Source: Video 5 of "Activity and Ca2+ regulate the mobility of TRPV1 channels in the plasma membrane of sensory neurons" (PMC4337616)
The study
The authors use optical recording of calcium entry through TRPV1, a calcium-permeable channel opened by capsaicin, to examine the activity and movement of single channels in the plasma membrane of isolated mouse dorsal root ganglion neurons and of cell lines.

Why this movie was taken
F11 cells (a dorsal root ganglion neuron x neuroblastoma hybridoma) were tried as an alternative to primary neurons. The cell is transfected with TRPV1-tagRFP and loaded through a whole-cell patch pipette with the calcium dye Fluo-4 (0.2 mM; brighter when calcium rises) and the non-fluorescent calcium chelator EGTA. The bath is a standard saline containing 1.8 mM calcium, with 100 nM capsaicin added by perfusion; imaging began with perfusion. Single greyscale panel, taken to be the Fluo-4 signal. TIRF microscopy shows only about the 100 nm next to the coverslip, so brightness also depends on how closely the cell adheres. The printed clock runs from 0.00 to 8.27 s, about 33 frames per second. Scale bar 5 µm.

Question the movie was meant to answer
How does the calcium dye signal behave over time and space in this cell type after capsaicin, and can local signals be located well enough to analyse?

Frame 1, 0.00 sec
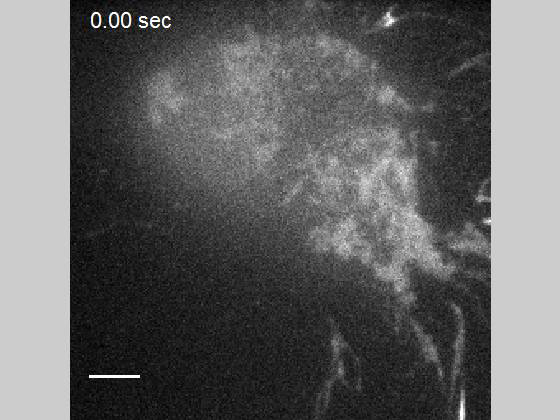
The F11 cell is at or near rest, with Fluo-4 from the patch pipette already filling its body and at least some of its fine processes. TRPV1 in its plasma membrane is a non-selective cation channel. When capsaicin, which crosses membranes, binds within the channel's transmembrane region, the pore opens and calcium runs down a gradient of roughly ten-thousand-fold from the 1.8 mM bath. Fluo-4 binds the entering calcium within milliseconds, while EGTA, a slower but high-affinity chelator, mops up what diffuses away. An open channel should therefore light a small spot over its pore, provided neighbouring channels and internal stores do not swamp it. The experiment asks whether F11 cells keep calcium that local.

Perfusion has only just begun, so capsaicin has probably barely reached the membrane. The signal is dim and mottled, with no discrete flashing site that I can separate from the texture; one frame cannot show flicker. The hazy, rounded part of the cell probably sits slightly off the glass, whereas the brighter, ragged lobe and the thin processes beyond it adhere closely. This pattern is therefore better read as a footprint of adhesion and dye than a calcium map. The few intense spots on outlying processes could be tight contacts or locally raised calcium.

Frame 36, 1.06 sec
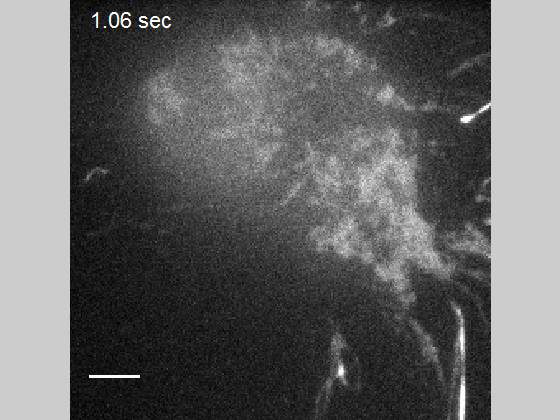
The F11 cell is now producing brief calcium rises confined to small sites, while Fluo-4 across its body stays unchanged, within about 1%. One compact site at the edge of the adherent lobe lights for about two frames at 0.15–0.18 s, goes dark, and fires again in the same place at 0.79–0.82 s. That is what a nearly fixed channel, or a few, opening and closing should produce while EGTA and diffusion clear the calcium.

Most activity is in the fine processes. One by the upper body is lit from 0.30 s to the end, the fork below the lobe is brightest from about 0.6 to 1.0 s then fades, and its neighbour flashes only at 0.70 s. In such narrow tubes, entering calcium can probably escape only lengthwise, so signals become large and elongated, blurring the channel's position.

The intense spot on the upper process fades by 1.06 s, which favours locally raised calcium over tight contact. TRPV1 is the likely source, but spontaneous openings, other channels or store release remain possible this early in perfusion.

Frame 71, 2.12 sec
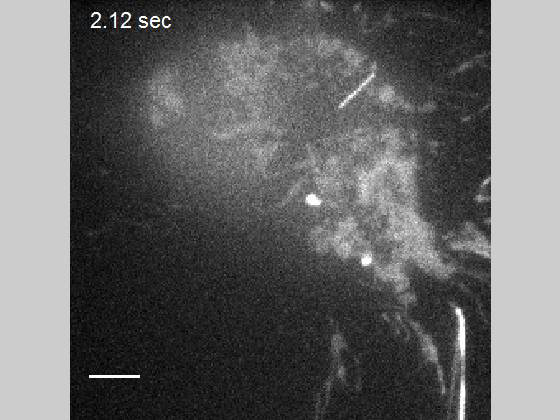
The F11 cell now produces local calcium rises beneath its body and lobe as well as in outlying processes, while its overall Fluo-4 level is up by only 2–3%. EGTA and diffusion probably keep each entry from spreading far. More active sites would fit capsaicin reaching TRPV1, but without a baseline this is unproven.

The sites differ in timing. One at the body-lobe border is lit at 1.61–1.82 s and, after a short gap, from 1.94 s, suggesting bursts of opening by one channel or a cluster. The lobe-edge site seen at 0.18 and 0.82 s fires again at about 1.5 s, at 1.79–1.85 s and from 1.97 s, always in the same place, as a nearly immobile channel reopening would. A third, inside the lobe, flickers from 1.48 s, with flashes at 1.64 and around 1.9–2.1 s.

A straight structure about 3 µm long lights first at its end nearer the lobe, at 1.88 s, and is bright to its other end, at the body's edge, by about 2.1 s. It is probably a narrow process or membrane fold in which calcium entering near one end spreads lengthwise. Elongated signals therefore also occur under the body, and localizing a channel there needs the first frames of the event.

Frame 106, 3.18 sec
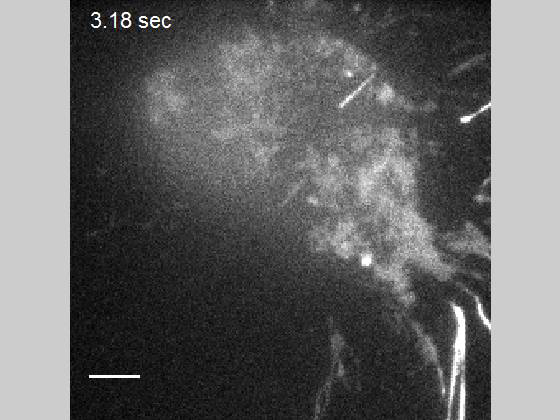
The F11 cell is switching calcium entry on and off independently at fixed sites. The body-lobe border site flickers around 2.3 s, is bright at 2.42–2.82 s and 2.97–3.09 s, and is near background at 3.18 s. The lobe-edge site is bright at 2.2–2.45 s, undetectable until about 2.7 s, and lit in place from 2.76 s. The site inside the lobe flashes between 2.33 and 2.64 s, then stops. This unmatched timing rules out a shared calcium oscillation or focus change and fits separate TRPV1 channels or small clusters gating while held nearly still. Such compact sites should be locatable, although channel number remains unknown.

The processes respond more persistently. The one beside the upper body, which had faded after 1.2 s, relights at about 2.3 s and stays bright from 2.45 s. Beyond the lobe, an outer process fills further along its paired strands from 2.7 s and a thin one beside it lights by 2.8 s, while the fork itself shows only a flash near 2.4 s. The straight structure stays lit but dips briefly near 3.15 s and recovers within a few frames. Calcium should diffuse 3 µm in a fraction of a second, so the dip and recovery favour continuing, briefly interrupted entry over trapped calcium. Body-wide Fluo-4 is up only about 4%.

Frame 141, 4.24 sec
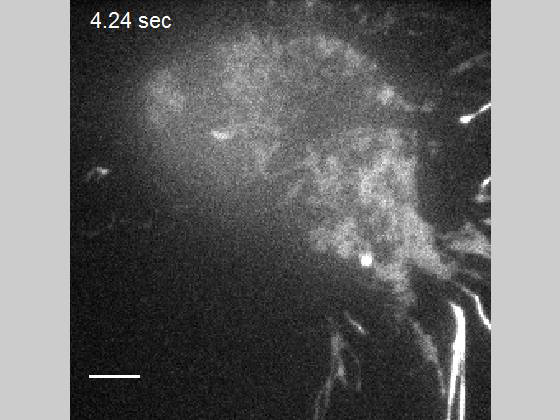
The F11 cell keeps gating calcium entry site by site, and the straight structure now shows how quickly it clears. Still bright at 3.42 s, it is faint by 3.55 s and gone by 3.70 s. Such a fall over about 0.2 s, after more than a second of signal, favours sustained entry that then stopped, and further weakens the idea of calcium trapped behind narrow necks.

The lobe-edge site stays lit in place from 3.18 to 4.24 s in every frame, probably through long or rapidly repeated openings, or several channels. The body-lobe border site fires again at 3.45–3.54 s and for a single frame at 3.85 s, so the same location has remained active, as expected of a nearly immobile channel or cluster. A compact site near the straight structure outlasts it briefly, fading by 3.8 s, so the two have separate sources.

On the far side, an outlying process already active at 1.1–1.4 s relights from 3.9 s. A short, elongated signal flickers beneath the rounded body at 3.94–3.97 s, 4.12–4.15 s and again at 4.24 s, so some membrane there lies within TIRF reach. Wider capsaicin action could explain this, but so could chance openings. Body-wide Fluo-4 is up only about 5%.

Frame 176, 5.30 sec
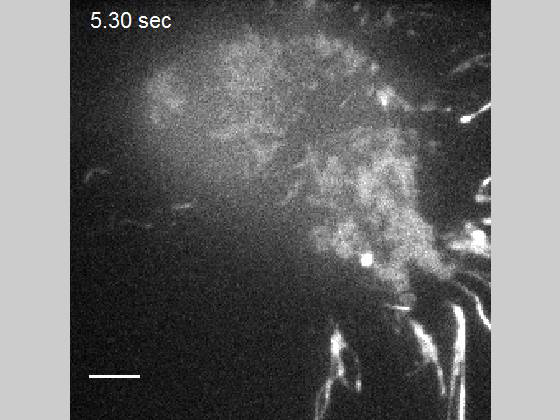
The F11 cell holds calcium entry on at one site while other sites switch on and off. The lobe-edge site has now been lit in every frame since 2.76 s, about 2.5 seconds, and its centre has not moved by more than about 0.2 µm. Sustained or rapidly repeated entry, balanced by EGTA and diffusion, would explain this. A channel or cluster there is probably almost immobile, but the spot is at the top of the display range, so its brightness cannot reveal steps or tell one channel from several.

The elongated site beneath the rounded body weakens at 4.42 s, flares at 4.61–4.79 s, and is gone by 5.0 s, as expected if channels reopen and then close. The site inside the lobe, silent since 2.64 s, flickers again from 4.54 s.

The fork peaks near its lower branch point at 4.7–4.8 s and again near 5.2 s, then near its upper end at 5.30 s, so it probably contains more than one entry point. A flattened process beside the lobe fills from about 4.95 s and is bright by 5.2 s; at 5.30 s the fork's neighbour flashes and a thin streak shows at the lobe's tip. Rising capsaicin or chance overlap could explain this clustering. Body-wide Fluo-4 has crept up only about 6%, with no travelling front, arguing against a calcium wave through the cell.

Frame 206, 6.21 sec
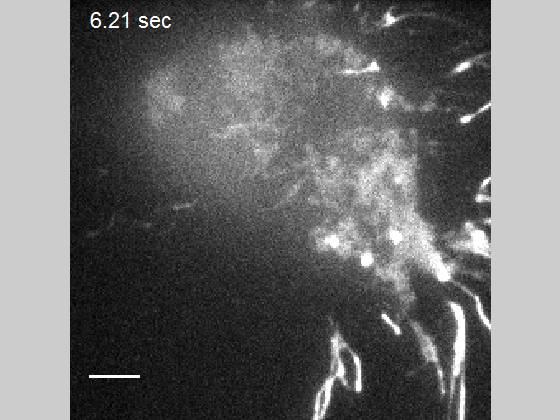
The F11 cell now holds several calcium entry points open at once, and Fluo-4 across the whole cell has begun to climb: about 12% above its starting level in the body and nearly 20% in the lobe by 6.21 s, roughly twice the rise at 5.30 s. This strengthens the case for rising capsaicin action over chance overlap, though there is still no pre-drug baseline. Entry is probably beginning to outrun EGTA; dye still arriving from the pipette could contribute, but would more likely slow down than speed up.

Two compact sites join the persistent lobe-edge site. The one inside the lobe, which only flickered earlier, is lit from 5.42 s, and one toward the lobe's outer flank from about 5.5 s. Both stay in place through 6.21 s, as nearly immobile channels or clusters would. A flash in the upper lobe at 5.45–5.63 s ends.

At the lobe's corner, Fluo-4 flickers at 5.57 s and 5.9–6.06 s, then stays high from 6.15 s as a gradient extending back into the lobe. Stronger or multiple entry there probably outpaces local buffering, making that source harder to locate.

At the body's upper edge, a spot that had flashed before relights at about 5.8 s and becomes a streak reaching inward by 6.0 s, probably calcium spreading along a narrow fold or process. A short process below the lobe's tip and the fork's side strand both light at about 6.0 s.

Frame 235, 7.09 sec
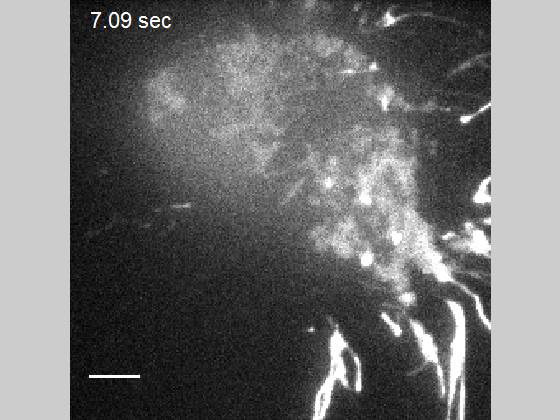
The F11 cell is turning over its calcium entry points, some closing as others open, while Fluo-4 across the cell keeps rising, to about 17% above its start in the body and 25% in the lobe. The sites gate independently, so no single cell-wide event drives them, but their summed entry is probably now raising calcium everywhere.

The outer-flank site stays bright to 6.94 s and then falls in about two frames, near background by 7.00 s, leaving the surrounding Fluo-4 haze little changed. So abrupt a loss, after about 1.5 s of steady signal, fits a channel or cluster closing. The lobe-edge site stays lit in place, now for over four seconds, and the site inside the lobe persists beside it. At the body's upper edge, the inward streak comes and goes, absent near 6.42 and 6.64 s but back at 6.52 and 7.09 s, while its spot fades slowly, as expected if entry there varies.

A site at the lobe's tip, which had flashed earlier, fires again from 6.91 s, and two in the upper lobe light by 7.09 s, one of them where the 5.45 s flash occurred. The fork's neighbour fills abruptly at about 6.3 s and stays bright, while a process beyond the upper body dims equally fast. TRPV1 gating under capsaicin probably drives this, with narrow processes amplifying each entry; the compact lobe sites remain the better candidates for localization.

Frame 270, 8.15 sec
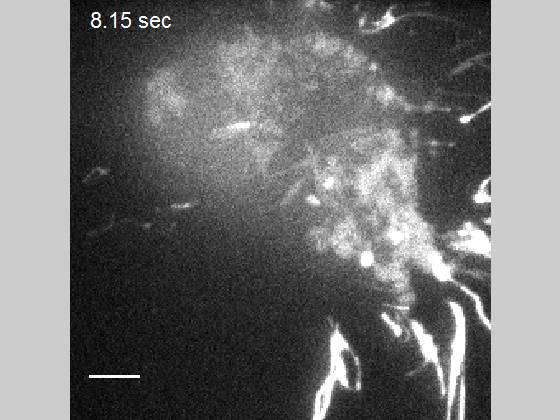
The F11 cell's compact entry points flicker while its general calcium signal keeps climbing: body Fluo-4 is about 25% above its start by 8.15 s, and the lobe about 34%. The lobe-tip and upper-lobe sites are dark at 7.27 s, but these are pauses. The tip flashes again at 7.33–7.4 and 7.7 s, and one upper-lobe site fires three times between 7.33 and 7.51 s before staying lit from 7.91 s. The body-lobe border site, nearly silent since 3.85 s, flickers from 7.18 s and is lit again in its old place from 7.79 s, as expected of a nearly immobile channel or cluster reactivating. Growing capsaicin action remains the simplest explanation for the climb, with entry probably exceeding what EGTA clears.

The lobe-edge site has now been active for over five seconds. Calcium entering through TRPV1 can lower its sensitivity to capsaicin (PMC3279049), but no closure appears here; the spot is too bright on the display to exclude a partial decline.

Elongated signals also appear: a thin streak by the lobe's tip from about 7.85 s, a far-side process by 7.97 s, and a streak under the rounded body that flashes near 7.9 s and again at 8.15 s. Calcium is probably guided along narrow folds or processes. Compact lobe sites can still be located, but the rising background lowers their contrast, the streaks and bright processes conceal their sources, and TRPV1 remains the probable, unproven channel.

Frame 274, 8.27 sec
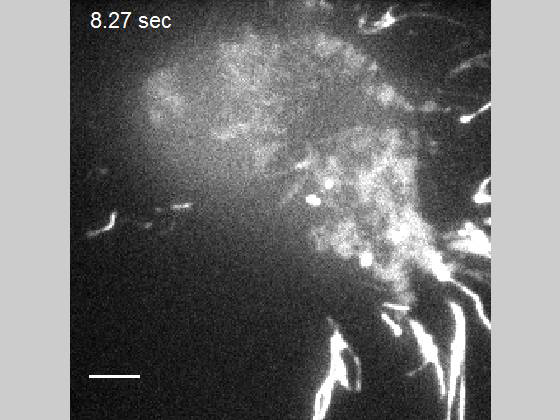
The F11 cell gates calcium entry within tens of milliseconds, and its local signals clear almost as fast. The streak beneath the rounded body is strong at 8.15–8.18 s and nearly gone by 8.21 s, so once entry stops, diffusion and EGTA probably empty even an elongated signal within about a frame. One upper-lobe site weakens at 8.18 s, is near background at 8.21 s and is back in place from 8.24 s, as expected of a nearly immobile channel or small cluster closing and reopening. The lobe-edge site shows no such gap in any frame, although closures shorter than the 30 ms frame, or of one channel among several, could be hidden.

New entry appears as a short streak at the body-lobe border at 8.24 s, and along a curved far-side process from 8.21 s. The movie ends with Fluo-4 about 27% above its starting level across the body and 35% in the lobe. Each entry clears locally, yet the total probably exceeds what EGTA can hold, so compact sites can still be located and followed, but against a rising background, and elongated ones less precisely. TRPV1 is the probable source.

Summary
TRPV1 lets calcium flow down its steep gradient into the F11 cell, where Fluo-4 reports it near the membrane while EGTA and diffusion limit its spread. At 0.00 s the body and lobe are dim and mottled. The lobe-edge site flashes for about two frames at 0.15–0.18 s, reopens in the same place at 0.8 s, and switches independently of the body-lobe border site from 1.5 s. It is lit in every frame from 2.76 s to the end. The border site is nearly silent after 3.85 s, flickers from 7.18 s and is lit again in its old place from 7.79 s, as a nearly immobile channel or cluster might reactivate. After about 5.3 s more sites and processes become active together, the fork, its neighbour and the lobe's corner stay bright, and individual sites keep flickering. Fluo-4 across the cell rises too, slowly at first (about 6% in the body by 5.30 s), then faster, to about 27% in the body and 35% in the lobe. Capsaicin-opened TRPV1 is the probable driver.

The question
The movie answers this partly. In time, F11 signals range from rapid flicker (8.18–8.24 s) to apparently sustained entry, on a background that climbs increasingly fast after about 5.5 s. In space, compact spots under the lobe can be located and recognized in place; the lobe-edge site at 2.12, 5.30, 7.09 and 8.27 s shows this best, staying within about 0.2 µm. I found no compact spot that clearly travels. Many signals, however, fill narrow processes or appear as streaks, as at 2.12 s (straight structure), 5.30 s (lobe tip) and 8.27 s (fork and far-side process). These hide the entry point, and the rising background lowers contrast, so F11 cells look less suitable for analysis across the whole cell or for long recordings. Another F11 recording in the study brightens still more, and a capsaicin-treated neuron recording also brightens late, so this rise is not unique to this cell. The movie shows neither drug-free activity nor TRPV1-tagRFP, so it cannot establish channel identity or number.

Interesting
1. The processes brighten far more than the body, often abruptly, and the body's own rise accelerates afterwards. High surface-to-volume ratio, denser TRPV1 or locally saturated EGTA could explain the difference; summed entry exceeding EGTA could explain the body's rise, with continuing dye loading a lesser possibility. The contrast is clear, the cause uncertain. Mapping TRPV1-tagRFP, varying EGTA and imaging without capsaicin would help separate these.

2. The lobe-edge site stays lit for 5.5 seconds while neighbours flicker, after flickering itself for the first 2.7 s. It may be a tethered cluster or a channel with unusually long openings. I am confident of its persistence and stable position, not of the channel count, because the spot saturates the display. Stepwise intensity analysis of unsaturated data, tagRFP bleaching steps and a TRPV1 blocker such as capsazepine could test this.

3. Streaks light along much of their length. The straight structure, about 3 µm long, lights from one end to the other in about 0.2 s and later empties about as fast; another streak clears within about a frame. A streak at the lobe's tip recurs with similar shape and place at about 0.8, 5.3, 5.7 and 8.27 s. These may be fixed membrane folds or fine processes beneath the cell, each confining calcium. I am moderately sure. A membrane dye, followed by correlative electron microscopy, could reveal them.

